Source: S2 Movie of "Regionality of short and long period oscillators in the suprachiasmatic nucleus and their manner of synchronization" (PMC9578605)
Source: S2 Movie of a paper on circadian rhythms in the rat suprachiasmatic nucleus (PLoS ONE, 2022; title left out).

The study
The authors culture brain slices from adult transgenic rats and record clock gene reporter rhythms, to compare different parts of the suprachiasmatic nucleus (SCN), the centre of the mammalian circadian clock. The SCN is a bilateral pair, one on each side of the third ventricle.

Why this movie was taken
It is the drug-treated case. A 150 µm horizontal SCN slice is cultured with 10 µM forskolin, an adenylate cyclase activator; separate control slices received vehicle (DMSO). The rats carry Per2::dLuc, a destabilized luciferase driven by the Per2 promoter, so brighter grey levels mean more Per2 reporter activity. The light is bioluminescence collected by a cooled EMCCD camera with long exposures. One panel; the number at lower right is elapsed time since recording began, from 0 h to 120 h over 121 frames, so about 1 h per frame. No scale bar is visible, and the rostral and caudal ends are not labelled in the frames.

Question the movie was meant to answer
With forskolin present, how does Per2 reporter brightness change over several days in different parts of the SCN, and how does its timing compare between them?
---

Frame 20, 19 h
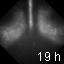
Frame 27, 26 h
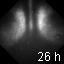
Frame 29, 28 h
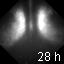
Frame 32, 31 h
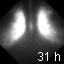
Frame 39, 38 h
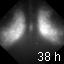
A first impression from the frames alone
One slice holds two Per2 periods, and its regions drift to near antiphase in forskolin. Early-end troughs fall near 20, 42, 65, 87 and 109 h (about 22.4 h apart). Wing troughs fall near 24-25, 49, 74 and 99 h (about 25 h apart). The wings therefore crest around 110 h, as the early cells bottom out. Neighbouring regions move in opposite directions within the same frames, so slice-wide changes in luciferin, focus or drug cannot produce this. A coupled SCN would be expected to hold one period. Established work shows that rat ventrolateral and dorsomedial SCN can dissociate under short light-dark cycles. A possible counterpart in a dish is inferred: tonic cAMP may swamp rhythmic VIP/cAMP signals and unmask local periods. The early end is also faster than in the untreated slice described in the notes, so forskolin may change period as well as coupling.

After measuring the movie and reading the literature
Forskolin lets clock regions run at different speeds
In one forskolin-treated slice of the rat's brain clock, one end cycles about every 22.6 hours and the outer wings about every 25 hours, so within five days they drift from nearly in step to opposite; the source paper reports this as its main result.

Missing tests come first. There is no second forskolin movie, vehicle movie, washout or receptor block, so the cause cannot be tested here. What follows is seen in one slice, in 2 of 2 nuclei.

The suprachiasmatic nucleus normally keeps one time because its cells hold one another in step. In this forskolin-treated slice they do not. The caudal tip cycles every 22.6-22.7 h and the rostro-lateral wings every 24.9-25.0 h. Two to 2.6 h apart at the first crest, they are about 12 h apart at the fifth, and their correlation falls from above +0.8 to -0.99 on both sides. Small tissue shifts, no repeated frames and no saturation after 80 h make an artefact very unlikely.

Three measurements narrow the first reader's account. The slice does not hold just two periods: they grade from tip to wing, and blurring two traces fails to mimic the middle, though it does better at one lower box. The drift is uneven, 1.6-3.0 h per cycle, so some coupling may remain. And the untreated slice also drifts a little: its lag grows from about 2 to 4.4-4.8 h, mostly by the third cycle, and its correlation slips to 0.53-0.58.

The best explanation, inferred, is that forskolin weakens synchrony and exposes local periods. In the paper, caudal is shorter in 6 of 6 forskolin slices against 3 of 6 vehicle slices. Isolation without drug also reveals short caudal periods: 22.4 h in coronal slices, 23.5 h in cut fragments. Because the fragments are slower than this tip, a direct effect of forskolin on period remains possible, but it is not required. The authors say forskolin left a cell line's rhythm unchanged. That steady cAMP swamps rhythmic VIP signalling is untested; the authors themselves speculate that sustained cAMP disrupts synchrony, and report that tetrodotoxin and MDL did not give desynchrony in their hands.

The source paper reports the finding. Its title and abstract name the two regions; its Results cite this movie and describe growing phase differences; Fig 3A plots the drift to near antiphase, and Fig 3E and S2 Fig map the periods. All other figures and supplements were opened too. Nearby papers show dissociation by another drug, gene deletion or light cycles. What is added here is only the cycle-by-cycle lags and the mixture test. The observation is real and clean, but it is the paper's own headline.

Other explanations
1. Forskolin directly shortens the caudal clock. For: tip 22.6 h here against about 24-24.5 h in S1, one forskolin slice near 20.9 h caudally, cut fragments only 23.5 h. Against: 22.4 h in drug-free caudal coronal slices; cell-line statement. About 15% as main cause; a partial effect is not excluded.
2. Slicing or culture alone desynchronises. For: S1 lag growth of 2.6-2.8 h and vehicle patches. Against: S1 lag is nearly flat after cycle 3; vehicle 3 of 6 with no consistent direction. Under 5% as whole cause.
3. Saturation, movement, focus or luciferin decline. Against: opposite motion in unsaturated frames, both nuclei, small shifts. Under 2%.
4. Two sharp oscillators blurred into a gradient. Against: mixture fits fail in the middle. For: better fit at lower right; display-scaled 64 x 64 px data. Cell-level mixing cannot be tested.

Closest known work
PMC9578605 (source; text opened) is the nearest: same movie, same finding, same proposed uncoupling. Left as new: only the per-cycle lags in this movie and the two-trace mixture test.
Koinuma et al. 2013 (source ref 21; not opened, known): short- and long-period regions in rat coronal slices, and forskolin desynchrony. Sujino et al. 2018 (not opened; named): earlier forskolin phase dispersal.
PMC10445652 (passages opened): aripiprazole raises cAMP and desynchronises mouse SCN cells; different drug, no regional period map in the passages read.
PMC10465001 (passages opened): mouse shell and core differ in period after CK1-delta deletion; genetic, and shell is slower.
PMC3353964 (passages opened): model of rat SCN dissociation under 22 h light cycles; light-driven.
PMC3162606 (passages opened): SCN phase waves with mixed intrinsic periods; passages show no forskolin.

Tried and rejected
Complete uncoupling: withdrawn, because lag increments vary from 1.6 to 3.0 h per cycle.
Two discrete periods: rejected by the period map and transects; blur of two sources fails in the mid boxes but fits better at lower right.
Fully locked control: withdrawn, because S1 correlations fall from about 0.9 to 0.53-0.58.
Saturation, repeats, movement: checked and rejected.
Searches found no second forskolin regional-period paper; this covers only the searchable open literature.

